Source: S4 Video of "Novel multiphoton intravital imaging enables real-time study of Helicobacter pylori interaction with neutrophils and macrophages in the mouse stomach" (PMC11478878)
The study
The authors open the stomach of living, anaesthetised reporter mice, hold the inner gastric mucosa under a suction-ring window, and film immune cells and H. pylori by multiphoton microscopy, with live drift-correction software (VivoFollow).

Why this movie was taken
It is the chronic-infection case, a LysM-eGFP mouse infected with H. pylori for 6 weeks, to set beside uninfected and 24 h infected stomachs. Single panel. Green: LysM-eGFP, which the authors use to show neutrophils. Red: RFP-expressing H. pylori. Blue: second harmonic generation, which the caption says marks vessels. The methods give live imaging from 30–40 µm depth with z-steps of 2–3 µm, excitation 870 nm. 41 frames; the printed clock runs from 00:00 to 00:40, with no unit printed, most likely hours:minutes (about 1 min per frame). Scale bar 20 µm.

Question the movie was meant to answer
How many neutrophils are in the gastric mucosa at 6 weeks of infection, and do they move, how and how fast?

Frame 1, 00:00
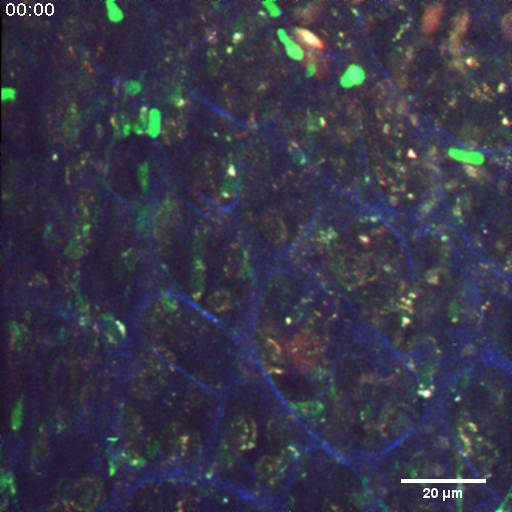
The gastric mucosa is a sheet of tubular glands packed with epithelial cells and separated by thin lamina propria carrying capillaries and immune cells. Second harmonic signal, which the caption assigns to vessels but which physically comes from fibrillar collagen, traces curved partitions around darker rounded compartments, probably glands with their surrounding stroma and vessel walls. H. pylori normally lives in the mucus and gland openings; its products and the epithelial chemokines it induces draw neutrophils out of blood, and in chronic infection this recruitment persists. The movie asks how many neutrophils occupy the tissue after 6 weeks, and how they move.

About seven or eight strongly LysM-eGFP-positive cells, most likely neutrophils, lie in the upper third of the field, so their distribution is patchy. Several are smooth rods about 7–8 µm long and 3 µm wide, as expected of neutrophils squeezed inside capillaries or narrow stromal gaps; another is rounder and lobed. A single frame cannot tell crawling from lodged cells. Dimmer LysM-positive cells between glands may be monocytes or macrophages, or neutrophils at other depths. Many granules emit in both the GFP and RFP channels, suggesting autofluorescent lysosomal or epithelial material, so I cannot identify individual H. pylori with confidence.

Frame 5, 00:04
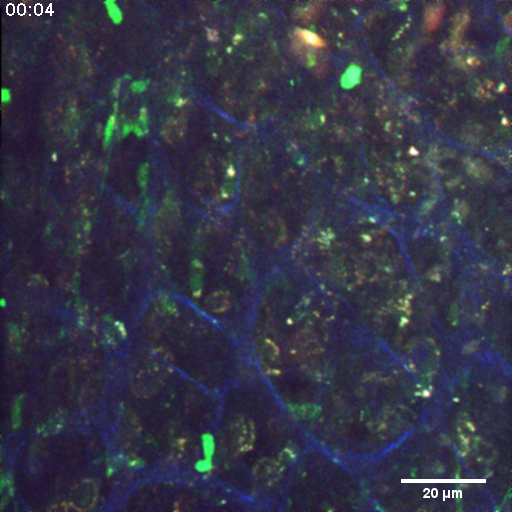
Most of the bright LysM-eGFP cells now look like neutrophils passing through mucosal capillaries rather than settled in tissue. The rod beside the gland at upper left is gone one frame later, and the one at far right within two, with no stepwise crawl. Thin slanted or flat streaks appear for single frames, as expected of cells carried by blood while the laser scans. The collagen and dim LysM-positive cells stay in place, so drift or refocusing is an unlikely cause. Different bright cells appear at 00:01 and 00:04 along the same faint line, the later one drawn out thin, probably in a narrow capillary.

Others stop: the rounded cell and the one at the top edge persist throughout, while a neutrophil that arrived at 00:02 beside a lower gland stays and has a rounded end by 00:04, through adhesion, slow crawling or physical trapping. The earlier count of seven or eight, and its patchiness, was therefore a snapshot of traffic. Transit is too fast to link cells between frames or give a speed.

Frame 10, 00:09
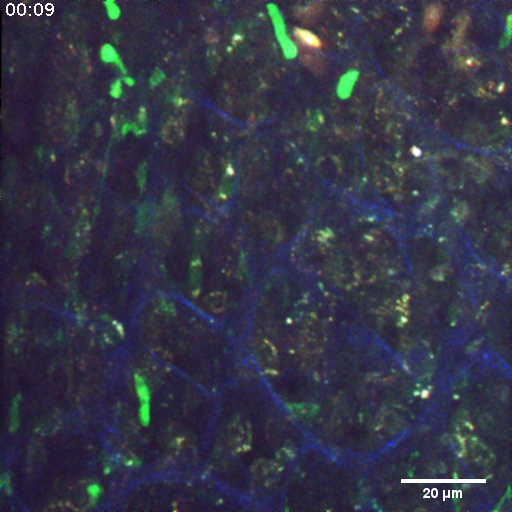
The LysM-eGFP neutrophils divide into cells swept through between frames and cells held for minutes. The lower-gland neutrophil that seemed to have stopped is gone by 00:05, so its pause was brief. A neutrophil in the far-right stroma stays from 00:05 to 00:06, then leaves, and flat one-frame streaks at 00:07 suggest continuing flow.

The upper-left junction, where rods appeared earlier, now holds cells. A neutrophil remaining there from 00:05 or 00:06 bends into a hairpin by 00:07, as if draped over a capillary fork. A rounder one arrives just above it at 00:07 and by 00:09 extends a thin tail toward it. Probably both are squeezing into narrow branches, by blood pressure, active crawling, or both; a queue is my guess, since the vessel lumen is unlabelled.

The long-lived rounded neutrophil barely moves until 00:08, then elongates and shifts roughly 2 µm by 00:09. Nearby granules do not share this shift, so it looks like slow crawling or being pushed. Most dim LysM-positive cells stay put, consistent with tissue residents, but the dim rounded one beside the fork moves about 4 µm away from it between 00:05 and 00:09 while its neighbours stay fixed. At about 1 µm/min, if frames are a minute apart, that resembles slow crawling by a monocyte, macrophage or weakly labelled neutrophil.

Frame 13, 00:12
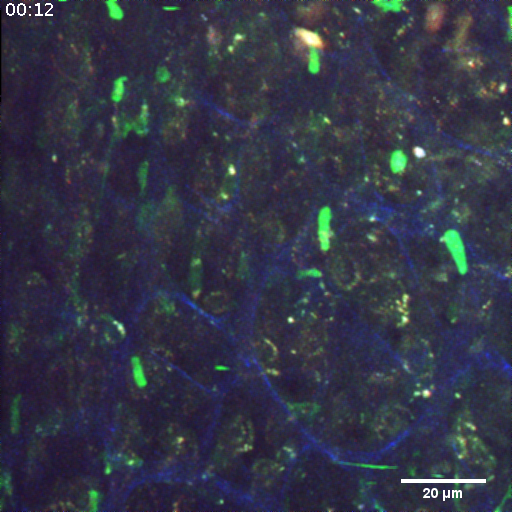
Neutrophil holding in the mucosa proves reversible even after ten minutes: the rounded LysM-eGFP neutrophil creeps perhaps another micrometre by 00:10, then is gone at 00:11, while the one at the top edge, held just as long, stays. The rounded cell's earlier elongation was therefore probably a prelude to release, by loosening adhesion or by deforming enough for blood to push it through. A rod appears at 00:11 about 35 µm away beside a large gland, but I cannot link the two.

That rod and another below the autofluorescent body hold position through 00:12, so lodging sites are refilled elsewhere. At 00:12 a rounded neutrophil also appears beside a small body that emits in every channel. At the upper-left fork, the group seen at 00:10 and 00:11 thins to one bright cell, as if a brief hold-up cleared. The 12 µm lower-left rod, notched midway at 00:09, is about 7 µm from 00:10 onward, with roughly 40% less signal, so probably two abutting neutrophils, one of which left. The dim cell beside the fork crawls about 2 µm farther.

One-frame arrivals around the central glands and flat streaks at 00:12 indicate continuing flow, now well beyond the upper third.

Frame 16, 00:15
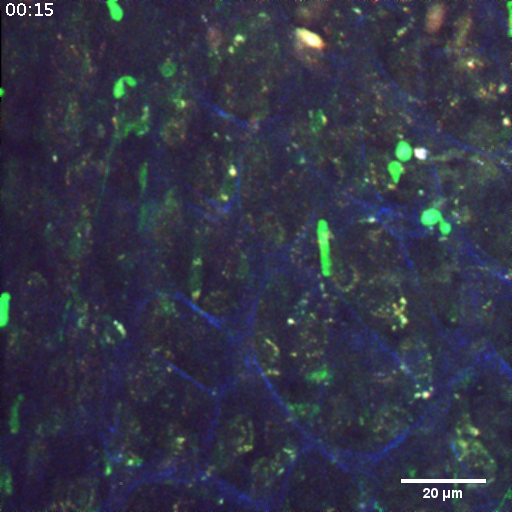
Some held neutrophils now move slowly enough to follow. The lower-left LysM-eGFP rod advances about 2.5 µm per frame along its own axis until 00:14 and is gone at 00:15. If a frame is one minute, that is about 2.5 µm/min, far below transit speed. The collagen does not shift with it, so the cell is crawling or being eased through a narrow capillary.

The rod beside the large gland held until 00:14. At 00:15 it is narrower and about 13 µm long, up from 10, its lower end having advanced farther than its upper. This resembles the elongation before the earlier rounded cell's release, though a replacement is possible.

The far-right rod and the one below the autofluorescent body are gone at 00:14. At 00:15 a two-lobed cell sits about 9 µm from the former, perhaps a neutrophil squeezing through a constriction, or two touching. A teardrop-shaped neutrophil joins a rounded one that had crept 2–3 µm by 00:14. The upper-left cell still flexes over its fork, while flat streaks at 00:14 show traffic continuing.

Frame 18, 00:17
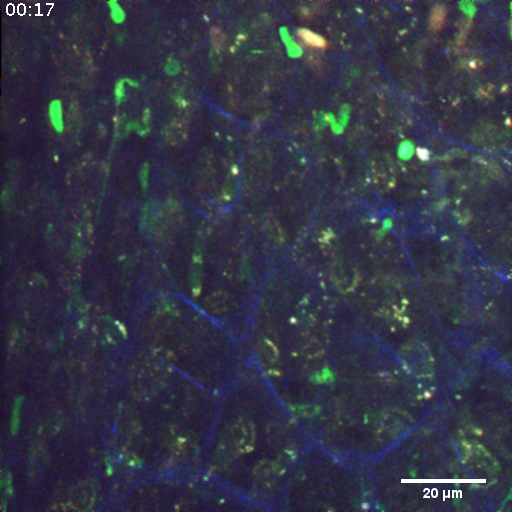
Neutrophil turnover continues, with release and refilling at different sites. Bright LysM-eGFP cells fall from about eight to five at 00:16 and return to about eight at 00:17, mostly different cells, so a steady count would hide exchange.

The stretched rod beside the large gland is gone at 00:16, strengthening the idea that elongation precedes release. But the teardrop-shaped neutrophil first pulls in its tail, rounds up by 00:16, then leaves, so elongation is not required, at least at this sampling; its rounded neighbour stays. The two-lobed neutrophil's smaller lobe joins the larger through a thicker neck at 00:16, favouring one cell squeezing through a constriction, and it is gone at 00:17. The small cell then about 11 µm away cannot be linked to it.

New arrivals at 00:17 include a V-shaped neutrophil, perhaps bent at a capillary fork, beside a persistent dim LysM-positive cell. The upper-left fork cell becomes thinner and dimmer, through stretching or leaving focus.

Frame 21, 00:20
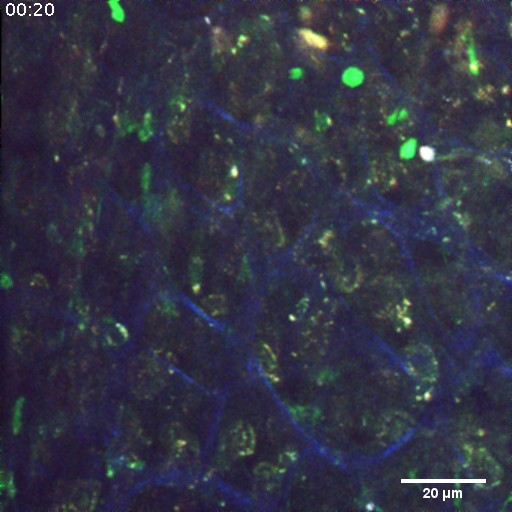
A few neutrophils now stay in place while changing shape, as others keep passing. Near the autofluorescent body, an LysM-eGFP neutrophil appears as an oval at 00:18, within about 1 µm of where the first rounded neutrophil was held until 00:08, and rounds up by 00:20 without shifting. The same capillary bend or adhesive patch probably caught both. The one beside the broadly emitting body becomes two-lobed at 00:18 but compact again by 00:19 and is still held, so deformation need not lead to release. Just above it, a newcomer sharpens into two narrow lobes at 00:20, perhaps folded around a constriction, or two cells.

Near the upper-right edge, a neutrophil enters and apparently shifts about 7 µm between 00:18 and 00:20, becoming thin: roughly 3.5 µm/min if it is one cell and frames are one minute apart. This fits crawling or slow squeezing.

The rod right of the broadly emitting body lasts one frame. The upper-left fork cell disappears at 00:20, but its faint line fades too, so a depth shift could explain its loss.

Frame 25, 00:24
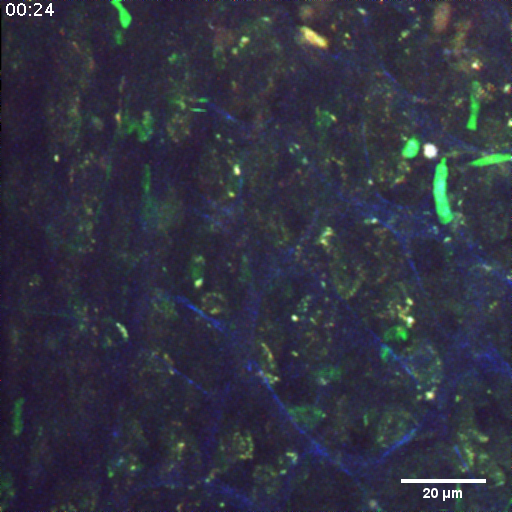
The clearest sustained neutrophil migration so far comes from the LysM-eGFP cell near the upper-right edge, now trackable as one cell. Its leading end advances about 4-5 µm per frame until 00:22, about 3 µm by 00:23, then almost stops at 00:24. If frames are one minute apart, that fits crawling or slow squeezing along a narrow channel, and it supports the earlier estimate of 3.5 µm/min.

Below the broadly emitting body, an 11 µm rod lies along a collagen line at 00:22, is gone at 00:23, and is replaced at 00:24 by one about 16 µm long and 3 µm wide. Repeated use of the same path suggests a capillary; the longer rod is either one stretched neutrophil or two end to end. A tapered cell beside the nearby fibre may be entering a joining branch.

The rounded neutrophil near the autofluorescent body is gone by 00:21 and the two-lobed one by 00:22, while the cell beside the broadly emitting body stays held. Flat streaks at 00:24 show fast traffic continuing.

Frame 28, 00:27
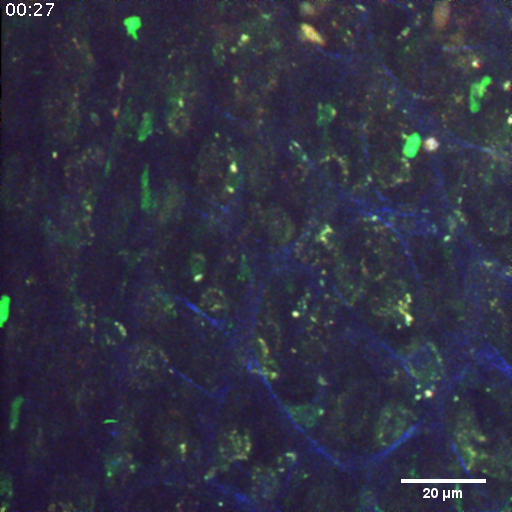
Fast neutrophil exchange continues while the slow movers show more deliberate behaviour. The 16 µm LysM-eGFP rod, the tapered cell and the crescent beside a lower gland are all gone at 00:25, leaving about four bright cells per frame. Changing newcomers near the left edge and single-frame streaks show that flow persists.

The tracked neutrophil near the upper-right edge does not resume its advance. It shortens at 00:25, then at 00:26 an angled limb appears at its upper end while its lower end withdraws, by roughly 3-4 µm up to 00:27 after allowing for slight tissue drift. Extension at one end with retraction at the other resembles crawling that has reversed or is probing a branch, and is harder to explain by steady flow alone, though a second cell could supply the limb.

The neutrophil held at the top edge since 00:00, the longest stay so far, frees itself. From about 00:23 it creeps fully into the field at 1-1.5 µm per frame, then shortens and rounds, leaving a stubby tail by 00:27. Even the firmest holding is therefore reversible. The one beside the broadly emitting body, held since 00:12, lengthens slightly but stays, so it is probably firmly adherent or trapped.

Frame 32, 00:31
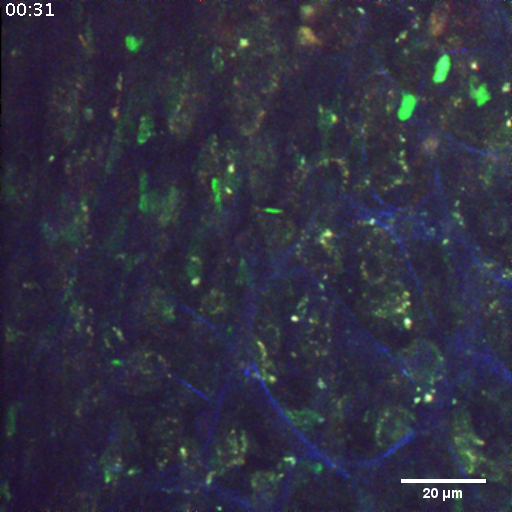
A long-held neutrophil lets go and migrates. The LysM-eGFP cell beside the broadly emitting body, held since 00:12, leaves it by 00:28 and travels about 19 µm by 00:31, in steps of roughly 4, 5, 6 and 3.5 µm. That is nearly 5 µm/min if frames are one minute apart. The body and nearby granules do not move with it, so this is not lateral drift. The body does dim sharply between 00:27 and 00:28 as the gland texture changes, so the tissue shifted in depth just as the cell left, and a mechanical nudge could have freed it. The cell remains a compact 6-8 µm capsule on a smooth course, consistent with crawling, perhaps inside a capillary. Its firm adherence or trapping was therefore reversible. At 00:31 a similar neutrophil appears about 12 µm behind it, too suddenly to trace.

The neutrophil near the upper-right edge goes nowhere: its limbs join at the base by 00:29, favouring one folded cell, and one then dims. The top-edge neutrophil creeps 3-4 µm after drift correction, then stops as a small round spot from 00:30, through rounding up or leaving focus. Single-frame streaks from 00:28 to 00:31 show that fast blood transit continues alongside.

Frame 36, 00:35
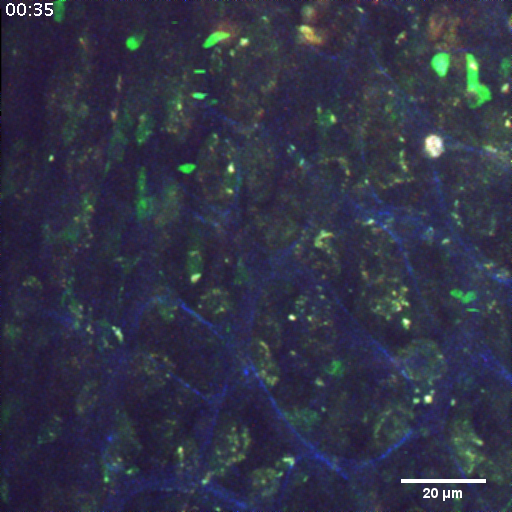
Two neutrophils now use the same route in succession. The LysM-eGFP follower first seen at 00:31 advances about 5 µm, then 7 µm, closing on the leader by 00:33. It then moves only 2 µm and settles near the leader's 00:31 position, probably blocked or newly adherent. The leader turns a corner, hooks at 00:34 and by 00:35 is a thin rod pointing down onto the folded neutrophil near the upper-right edge. Shared capillary geometry could guide both, as could neutrophil-to-neutrophil attraction, known from other inflamed tissues. Contact could be only overlap in depth, and the close approach at 00:33 leaves a small chance of swapped identities.

Elsewhere, a large neutrophil occupies a collagen junction only at 00:33, and streaks up to 18 µm long at 00:34 mark fast transit. The broadly emitting body brightens in all channels at 00:35 while extra collagen fibres appear, so a depth shift is likelier than a cellular response.

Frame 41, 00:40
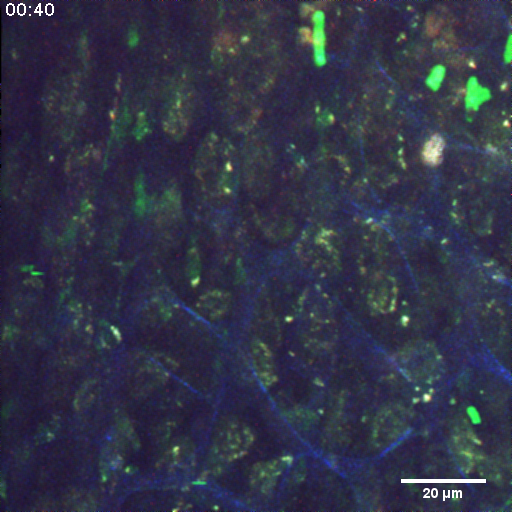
By the end, neutrophils pass through most of the field but accumulate mainly near the upper-right edge. The follower stays where it settled until 00:39, joined at 00:36 and 00:37 by a second LysM-eGFP capsule that is not distinguishable afterwards, then at 00:40 slips about 3.5 µm back toward the way it came. The leader's thin limb shortens about 2-3 µm by 00:36, and by 00:40 it forms a compact three-lobed mass with the folded neutrophil. The route has therefore led to holding for several minutes, through adhesion, a blocked capillary or mutual attraction.

A rod at the top edge stretches by about 2 µm, from 11 to 13 µm, between 00:38 and 00:40, its upper end advancing nearly 4 µm and its lower end about 2, resembling slow squeezing. A dim cell among the lower glands elongates at 00:37 and is gone at 00:38, again stretching before release. A faint rod follows collagen below the broadly emitting body only at 00:39, probably in a narrow capillary.

Streaks persist to 00:40, with about five bright cells then: sparse neutrophils, mostly fast transit, some crawling or squeezing at roughly 1-5 µm/min if frames are one minute apart. Exit into tissue remains unproven.

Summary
At 6 weeks of *H. pylori* infection, the gastric mucosa carries a continuous traffic of LysM-eGFP-bright cells, most likely neutrophils, between glands outlined by collagen. Many are replaced between frames (00:01–00:04), and single-frame streaks persist to 00:40, as expected of cells carried by blood. Others are held for minutes and then released: a rounded cell until 00:10, one beside a broadly emitting body from 00:12 to 00:27, and one at the top edge from 00:00 until about 00:23. Some change shape without leaving (00:18–00:20).

A slower group crawls or is squeezed along narrow paths. One neutrophil advances near the upper-right edge from 00:18 to 00:23, stalls, then folds. The one beside the broadly emitting body leaves by 00:28 and travels about 19 µm by 00:31, its release coinciding with a depth shift of the tissue. A second follows its route (00:31–00:33), and the leader joins the folded cell in a compact mass by 00:40. Most dim LysM-positive cells stay put, like tissue residents, but one crawls about 10 µm between 00:00 and 00:18. Vessel lumens are unlabelled, so the intravascular reading is inferred.

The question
The movie answers partly. About three to twelve bright cells, averaging five or six, occupy a field roughly 120 µm across at any moment (about twelve at 00:11, three or four at 00:28–00:31, five at 00:40). These are snapshots of traffic, not a resident population, and the imaged volume is unknown. They move in three ways: transit too fast to track (streaks at 00:12 and 00:40), holding for minutes, and slow movement at roughly 1–5 µm/min, with steps up to 7 µm, if frames are one minute apart (00:12–00:14, 00:18–00:30). Active crawling cannot be separated from squeezing by blood pressure, and exit into tissue is unproven.

The study's other movies give a rough comparison. The 24 h movie shows more bright cells (about 10 per 10,000 µm², against about 4 here), mostly irregular cells lingering between glands: about 90% have a bright cell within 4 µm in the next frame, against about 60% here. The uninfected movie shows only about 0.1 clearly Ly6G-positive cell per 10,000 µm². Chronic infection thus looks intermediate in number and more transient than 24 h. These are single movies with different labels, magnification and probably depth, so infection is not shown to be the cause.

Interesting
1. Held neutrophils sometimes stretch before leaving (00:08–00:11, 00:15–00:16, 00:27–00:28). Deformation may free them from narrow capillaries. Confidence is low to moderate, because others leave rounded, replacement is possible and the 00:28 release came with a tissue shift. Faster imaging with labelled plasma, with and without integrin blockade, would separate squeezing from loosened adhesion.

2. Two neutrophils follow one route, and the leader joins a third cell (00:28–00:40). This could reflect a shared capillary, a blockage or neutrophil-to-neutrophil attraction. Trains of neutrophils queue in mouse lung capillaries after kidney injury (PMC12077900), while LTB4 drives clustering in wounds (PMC7372224). The succession is fairly secure; its cause and true contact are not. Endothelial labelling, three-dimensional tracking and LTB4-receptor blockade would test these.

3. New neutrophils keep appearing at the same spots. About 38% of arrivals (25 of 66) land within 2.5 µm of a spot used at least two frames earlier, against about 7% for random nearby positions; the site of the first rounded cell is refilled at 00:18. This favours fixed capillary bends or adhesive patches, though not which. The broadly emitting body lies beside one holding site, but it precedes the neutrophil there and its apparent growth (about 2 µm at 00:00, 5–7 µm by 00:40) may be slow depth drift, so it need not be an attractant. Vessel labelling and full z-stacks would map the sites.

